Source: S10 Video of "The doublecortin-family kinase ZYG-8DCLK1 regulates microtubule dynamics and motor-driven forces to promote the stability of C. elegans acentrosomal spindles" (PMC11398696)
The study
The authors remove ZYG-8, a microtubule-associated doublecortin-family kinase, from C. elegans oocytes with an auxin-inducible degron and test what it does in the meiotic spindle, which forms without centrosomes.

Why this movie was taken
It is the no-auxin control of a photobleaching (FRAP) experiment. The oocyte comes from the ZYG-8 AID strain (degron-tagged ZYG-8 plus TIR1) but had no auxin, so ZYG-8 is not depleted. Green is GFP::tubulin, marking microtubules; ZYG-8 also carries GFP but is not detectable at these settings. The oocyte was dissected into medium and filmed at once on a spinning disk confocal. Three frames precede bleaching; at time 0 a 405 nm laser bleached a region near one spindle pole. Single panel; the bleached region is not marked in the frames shown. Clock in min:sec, from -00:01 to 00:59; about 201 distinct frames. Scale bar 5 µm.

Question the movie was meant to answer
After tubulin fluorescence near one pole is bleached, what happens to the signal there over the next minute, and on what timescale?

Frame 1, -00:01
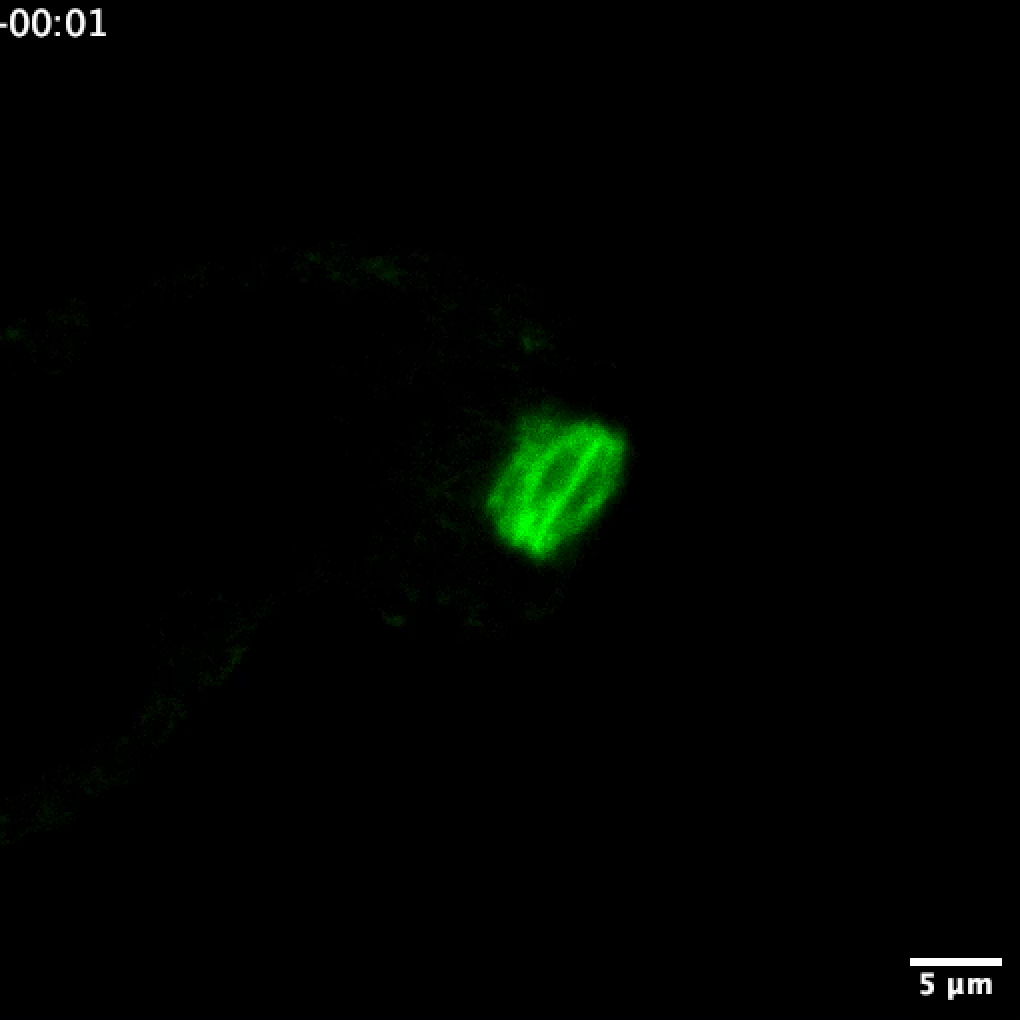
The oocyte has already built a compact bipolar meiotic spindle: GFP::tubulin shows microtubule bundles running pole to pole over roughly 8 µm, converging modestly at two broad ends. With no centrosomes to organise them, C. elegans oocyte microtubules are known to assemble near the chromosomes, and motors and crosslinkers then sort them into bundles and gather their minus ends into poles. The dim elongated gaps between bundles are probably where the unlabelled chromosomes sit, since in these spindles microtubules run along the sides of chromosomes. The shape fits a metaphase-like stage, though without a chromosome marker I can't distinguish meiosis I from II. The signal is strong along the bundles and toward one pole, while the cytoplasm is nearly dark at this contrast; soluble tubulin is presumably there, but too dilute to show.

This steady shape can hide rapid turnover, as tubulin subunits are added and lost and microtubules may slide or flux poleward. Bleaching near one pole will mark a population of subunits: exchange with unbleached tubulin would refill the dark zone in place, whereas transport would move it. ZYG-8 is present here, so this oocyte sets the normal rate against which depletion can be compared. Nothing has been bleached yet.

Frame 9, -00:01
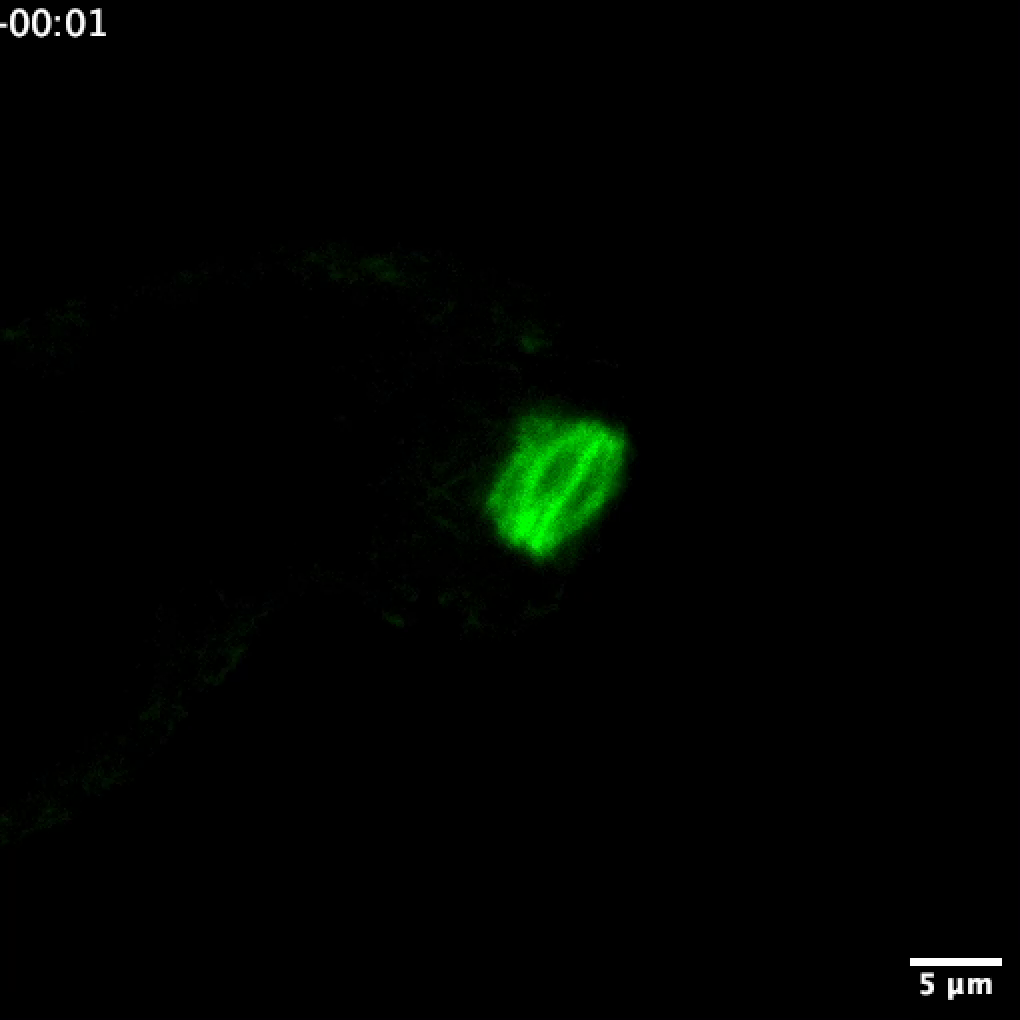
The spindle did not visibly change: the same GFP::tubulin bundles run between the same two ends, with no change in length or in the brighter signal toward one pole. Within this fraction of a second, assembly and loss of microtubule polymer are balanced closely enough to keep the architecture constant. That gives a stable baseline, so a sudden local loss of signal at time 0 can be attributed to the laser, although a steady total says nothing about how fast individual tubulin subunits are being exchanged.

Outside the spindle, faint patches persist around what is probably the oocyte periphery. They may be sparse cortical microtubules, which are known in C. elegans oocytes, though autofluorescence could also contribute. Their flicker between frames is too close to noise to read as microtubule growth or shrinkage.

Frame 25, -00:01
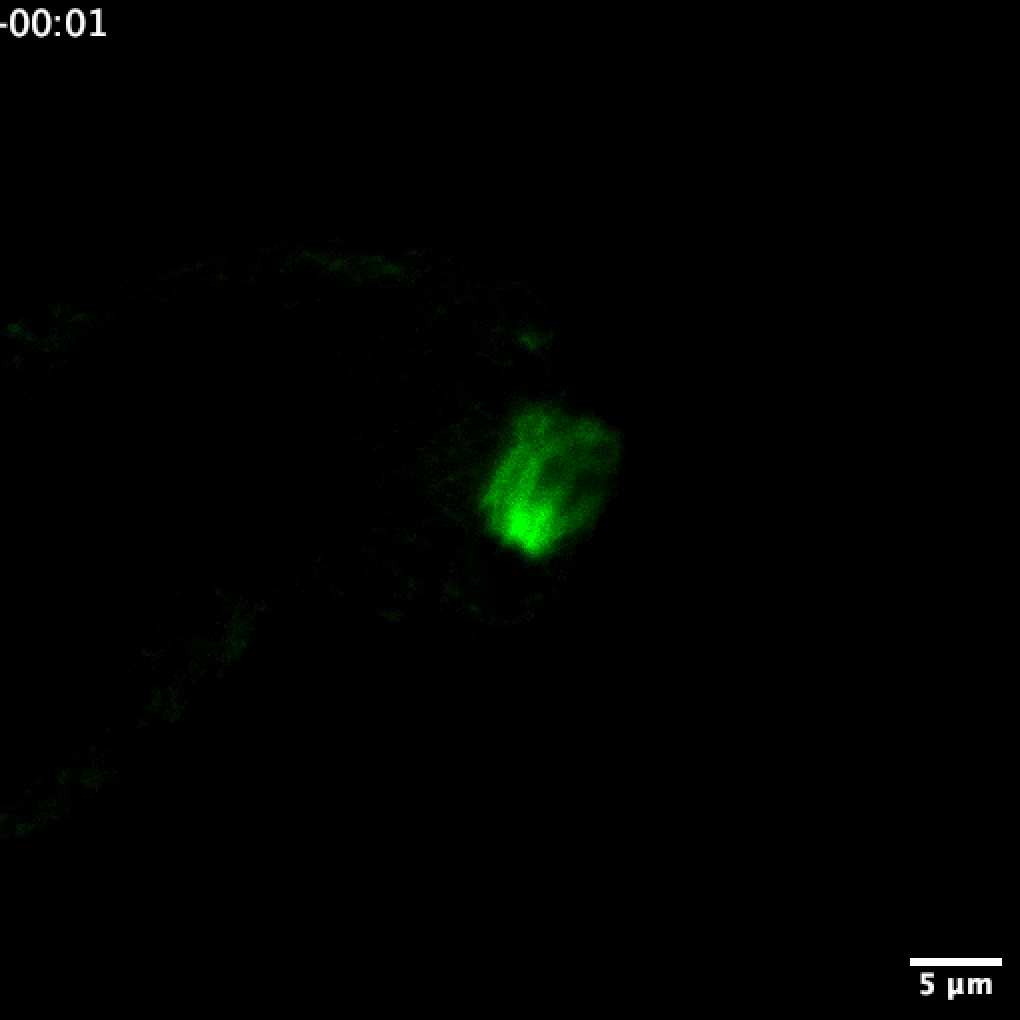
The oocyte has abruptly lost much of its GFP::tubulin signal around one pole and along that side of the spindle, while the opposite pole stays bright. The laser most likely caused this: microtubule depolymerisation would rarely remove so much signal within one clock second, and the spindle keeps nearly its full length and width, with faint bundles still reaching the dimmed end. The tubulin is therefore probably still in the polymer, with its GFP switched off.

The clock still reads -00:01, perhaps through rounding. The spindle has also shifted slightly and the visible bundle pattern differs, so a small focus change may contribute to the dimming.

If this is the bleach, the dim zone now reports exchange: recovery needs unbleached tubulin, brought in by new growth from the soluble pool or by bright microtubules moving in from the rest of the spindle. No recovery is visible yet, and the bright opposite pole provides a reference.

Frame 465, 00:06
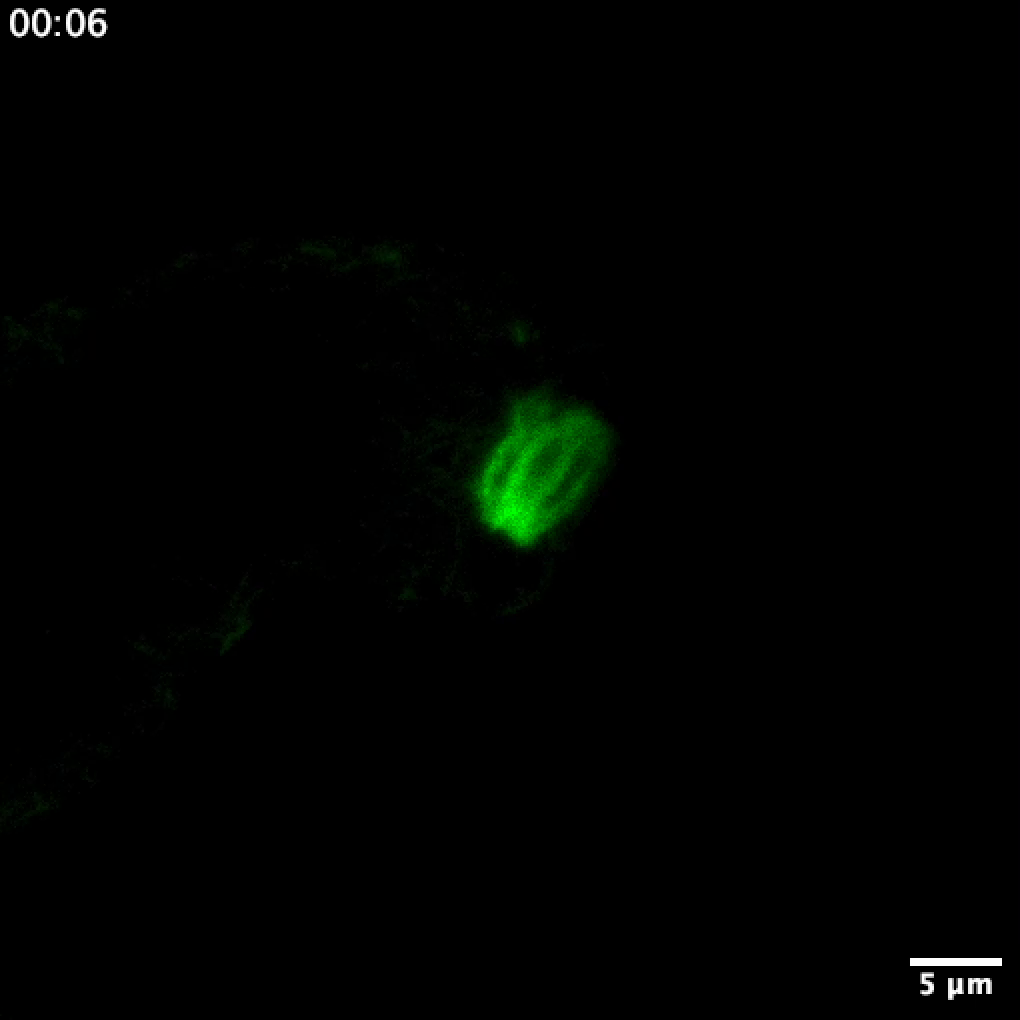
The spindle has begun to replace its bleached tubulin: about seven seconds after the pulse, the dimmed end has regained roughly a quarter of the GFP::tubulin it lost, and separate bundles can again be made out running to it. The signal rises gradually within the bundles, with no bright band crossing from the unbleached pole. That fits dynamic microtubules that shrink and regrow from unbleached soluble tubulin. The bundles reappear within much the same outline, so individual microtubules are probably turning over while the spindle's architecture is held.

The unbleached half changes too. Its central bundle dims by up to about a quarter on the side facing the midspindle, while the pole tip holds its signal. Bleached subunits are probably mixing in there, and bright polymer may also be moving toward its own pole: in other C. elegans metaphase spindles bleach marks near the poles move poleward at about 8.5 µm/min (PMC8225387). A small roll through focus could contribute. The recovery supports a bleach rather than lasting microtubule loss, and most of it is still to come.

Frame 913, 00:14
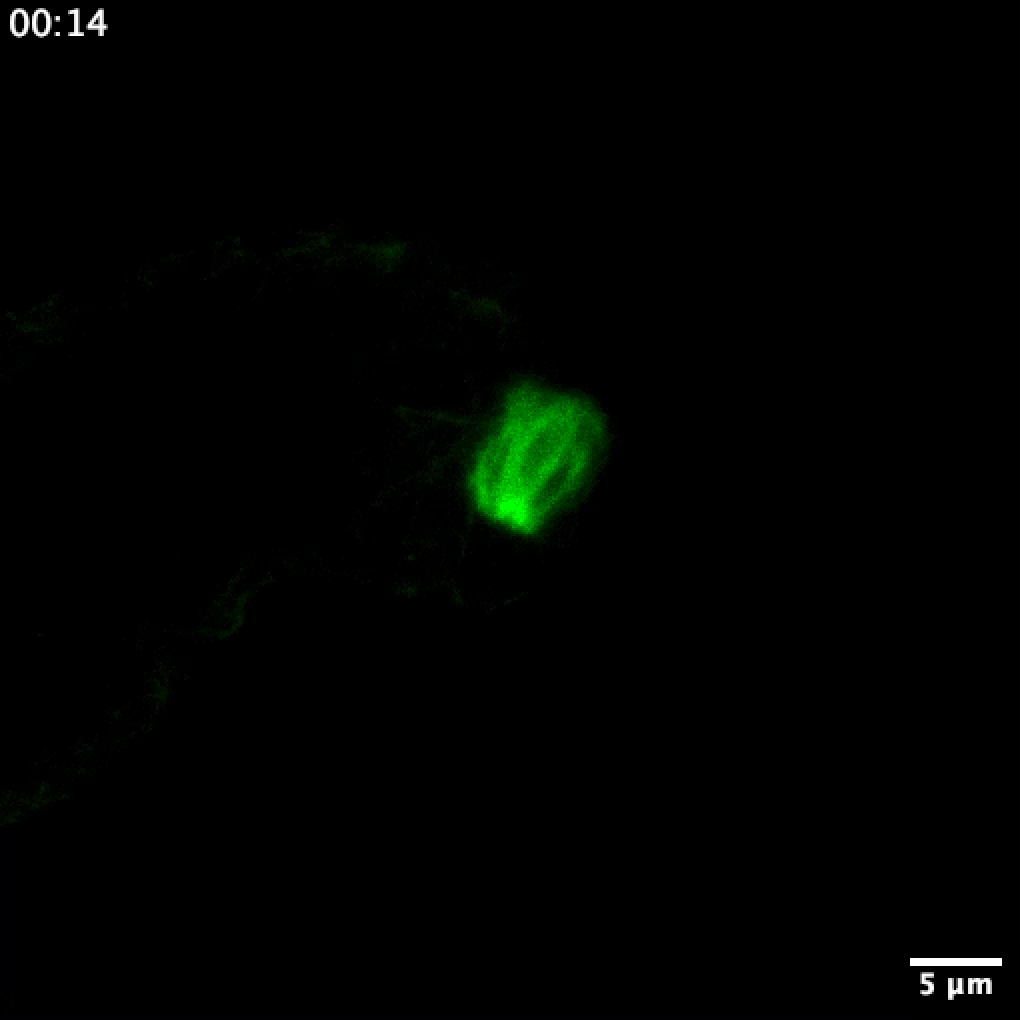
The spindle keeps exchanging its tubulin at nearly the pace of the first seconds: the bleached end has now regained about half of the GFP::tubulin it lost, up from about a quarter at 00:06. Recovery is further along beside the midspindle than at the bleached pole's tip. At the same time the bright signal of the opposite half has drawn in to a compact patch at its own pole, with the bundles leading to it dimmer than just after the pulse. Nothing bright crosses between poles. Together these changes suggest local regrowth, perhaps seeded mainly near the midspindle, combined with poleward movement in each half; faster turnover near the midspindle, without movement, could give part of the same pattern.

The bundles curve around slightly different gaps, and the spindle has shifted by roughly 0.6 µm without clearly changing length. A small rotation through the focal plane could explain both, and may add to the apparent recovery. From about 00:10 a fibre stands out in the cytoplasm on the oocyte-interior side, among a tuft of fainter ones already there before the pulse. It is probably a microtubule or thin bundle that grew or came into focus.

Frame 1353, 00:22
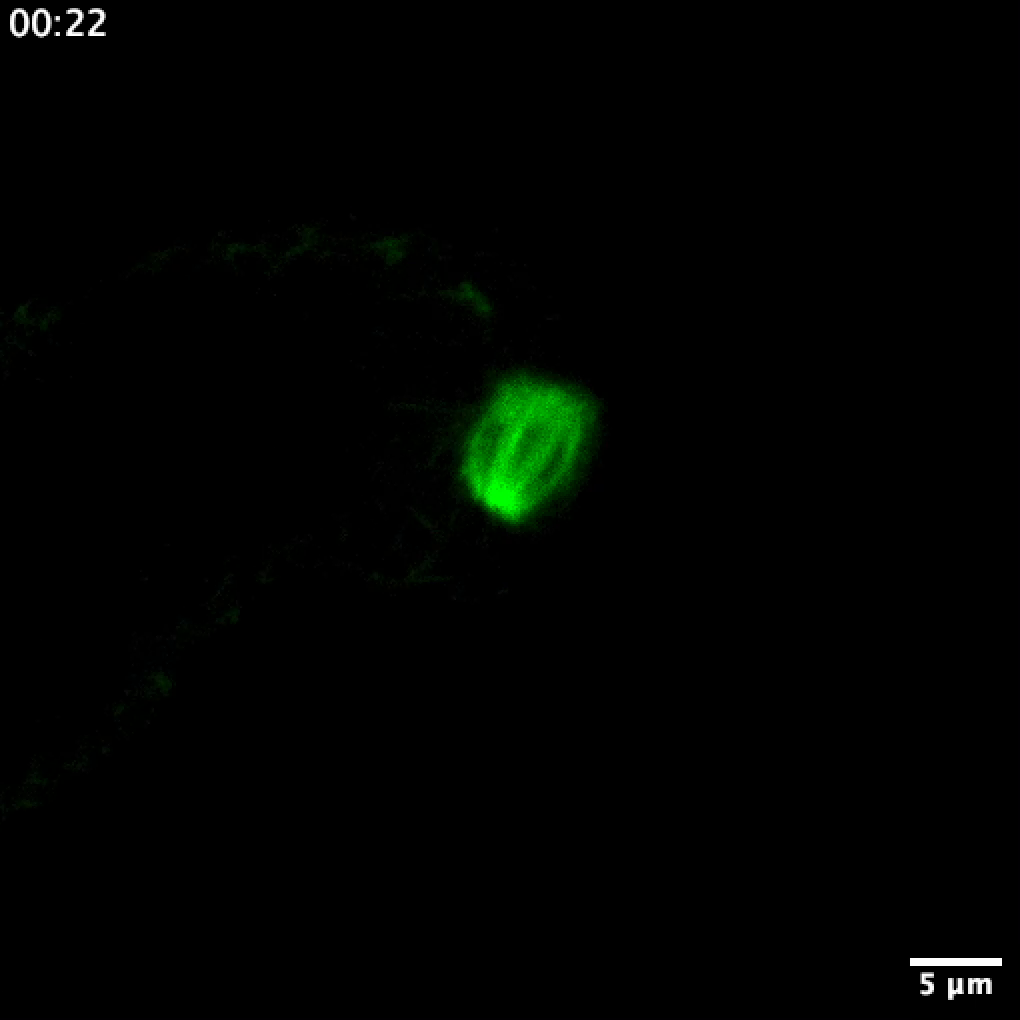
The spindle is still exchanging its tubulin, with little sign of slowing: the bleached end gains about as much as in the previous eight seconds and has regained some 60 to 75% of the GFP::tubulin it lost. Bundles now run almost continuously from it to the unbleached pole, which itself brightens only slightly, so most of this gain is real refilling of the bleached half. No bright mark crosses from pole to pole, so growth from the soluble pool remains the best source for the new signal. The unbleached pole is still brighter, but that gap is not all missing recovery, because the signal was uneven before the bleach; the fair reference is the same end before the pulse.

Spindle length stays near 8 µm, so microtubules are being replaced without net growth or collapse. The spindle has moved by about 0.7 µm and a nearby peripheral patch shifts similarly, which suggests drift of the oocyte or cytoplasm more than spindle-driven movement. The patch also becomes larger and brighter, so cortical microtubules may be gathering there or coming into focus. The cytoplasmic fibre beside the spindle has faded while faint ones appear elsewhere, consistent with short-lived microtubules or with focus change.

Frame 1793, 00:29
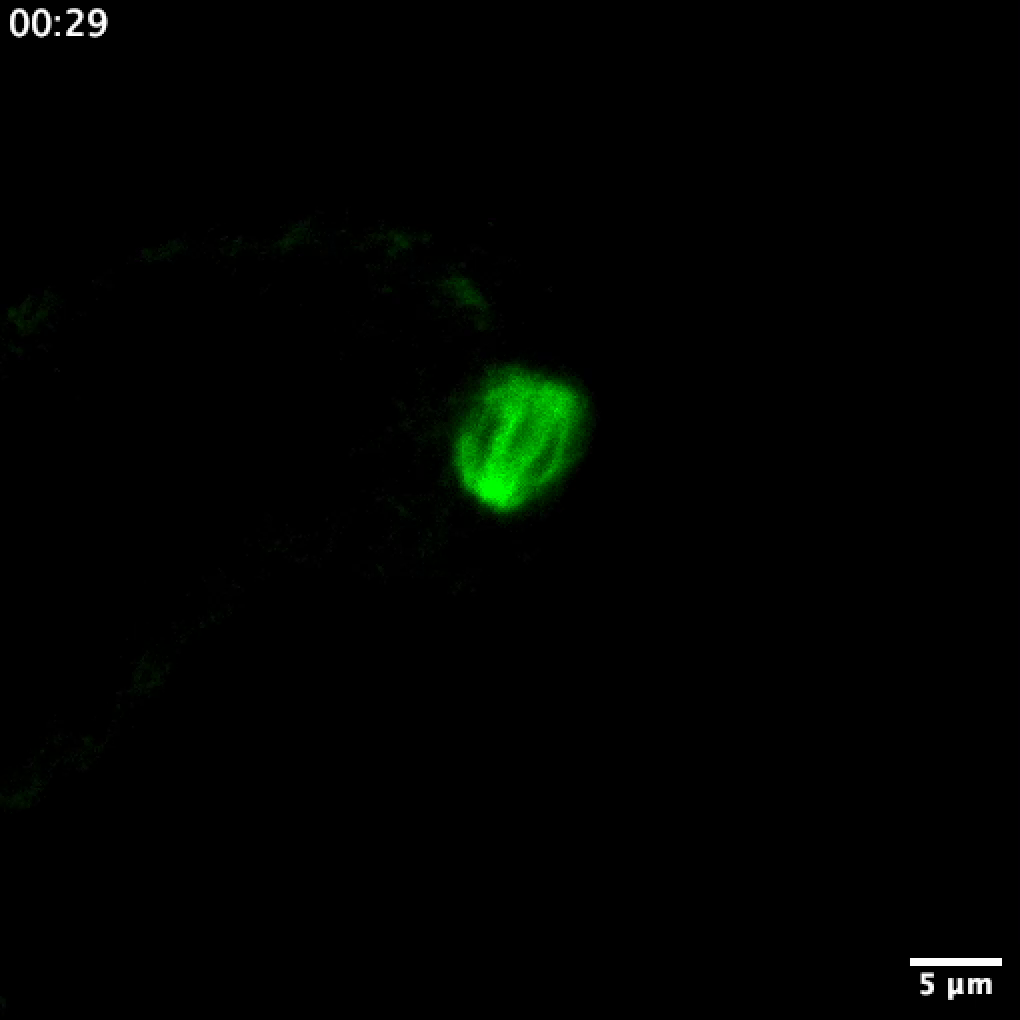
The spindle continues to recover, now somewhat more slowly: the bleached end has regained about 75 to 85% of the GFP::tubulin it lost. The gain is largest at its corner farthest from the oocyte interior, which had lagged and where bundle ends now stand out as a brighter patch. This probably means unbleached tubulin has reached the pole-end bundles themselves, last to refill, although a slight rotation through focus could also brighten one corner. The bright patch at the unbleached pole has not spread along the bundles, so the new signal does not come from there. A falling rate is expected as a single exchanging population nears its plateau and does not by itself require a second, longer-lived set of microtubules.

The spindle keeps its length and gaps, and moves roughly 0.6 µm. The nearby peripheral patch shifts less and lengthens toward the spindle, so drift alone does not explain it. The faint cytoplasmic fibres fade within the first two or three seconds. Depolymerisation would fit, but the periphery on that side also dims, so focus change is equally possible.

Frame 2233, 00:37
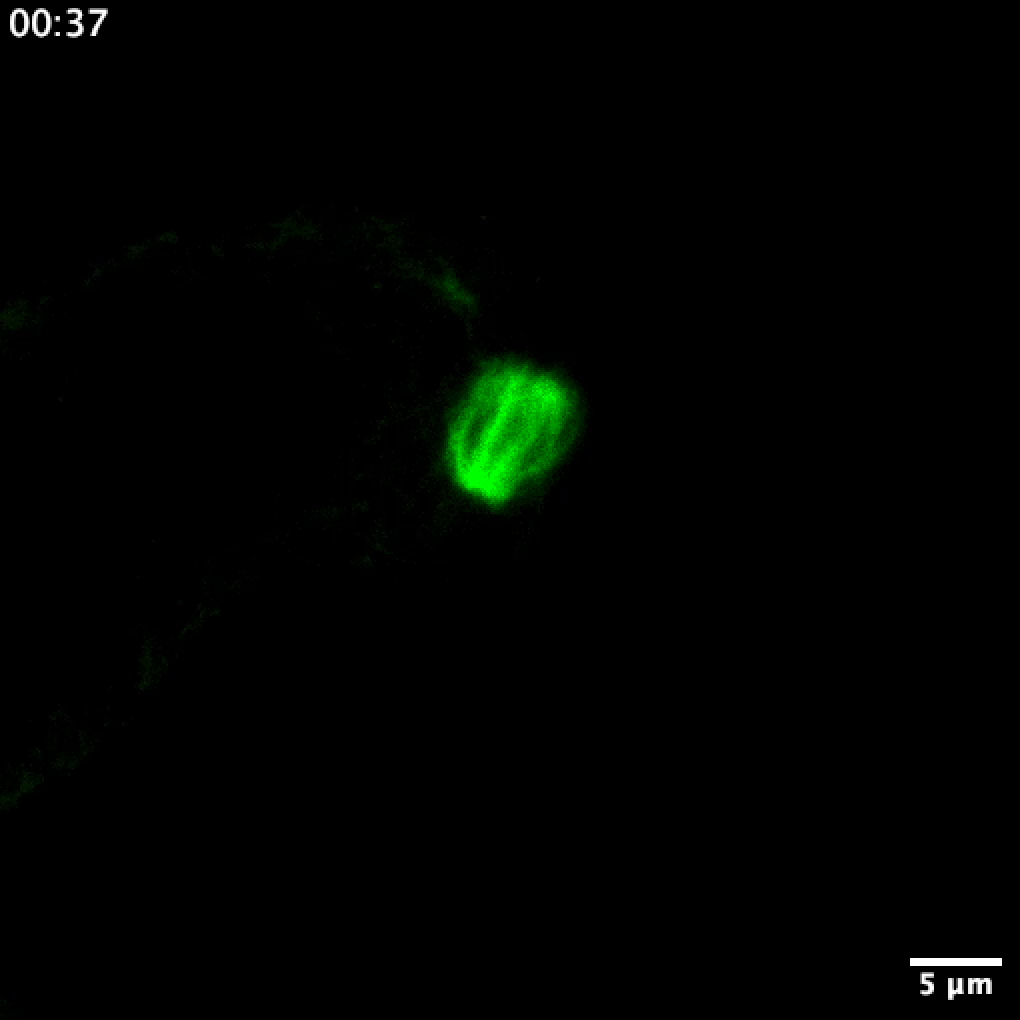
The spindle has refilled most of its bleached end: between 00:29 and 00:37 the signal there climbs to between about 85% of its pre-bleach loss regained, in the most strongly bleached part, and full recovery over the whole end. Its outer corner stands out slightly more, and one central bundle is now bright almost from end to end. The unbleached half also brightens by about 5% over these seconds, so some of the gain is not exchange; a better-focused or slightly rolled spindle, or a little added polymer, could lift both halves. Near a plateau, exchange need not have slowed: once much of the bleached tubulin has been replaced, one unbleached subunit mostly swaps for another, and continued turnover becomes invisible.

At the unbleached pole, the compact bright patch has broadened into a band where several bundle ends meet. Microtubule ends may be rearranging across this broad, centrosome-free pole, but the gaps between bundles also change shape, so a slight roll through focus is at least as likely. The broadening runs across the pole rather than toward the bleached end. Spindle length holds near 8 µm, and the small shift is again shared with the peripheral patch.

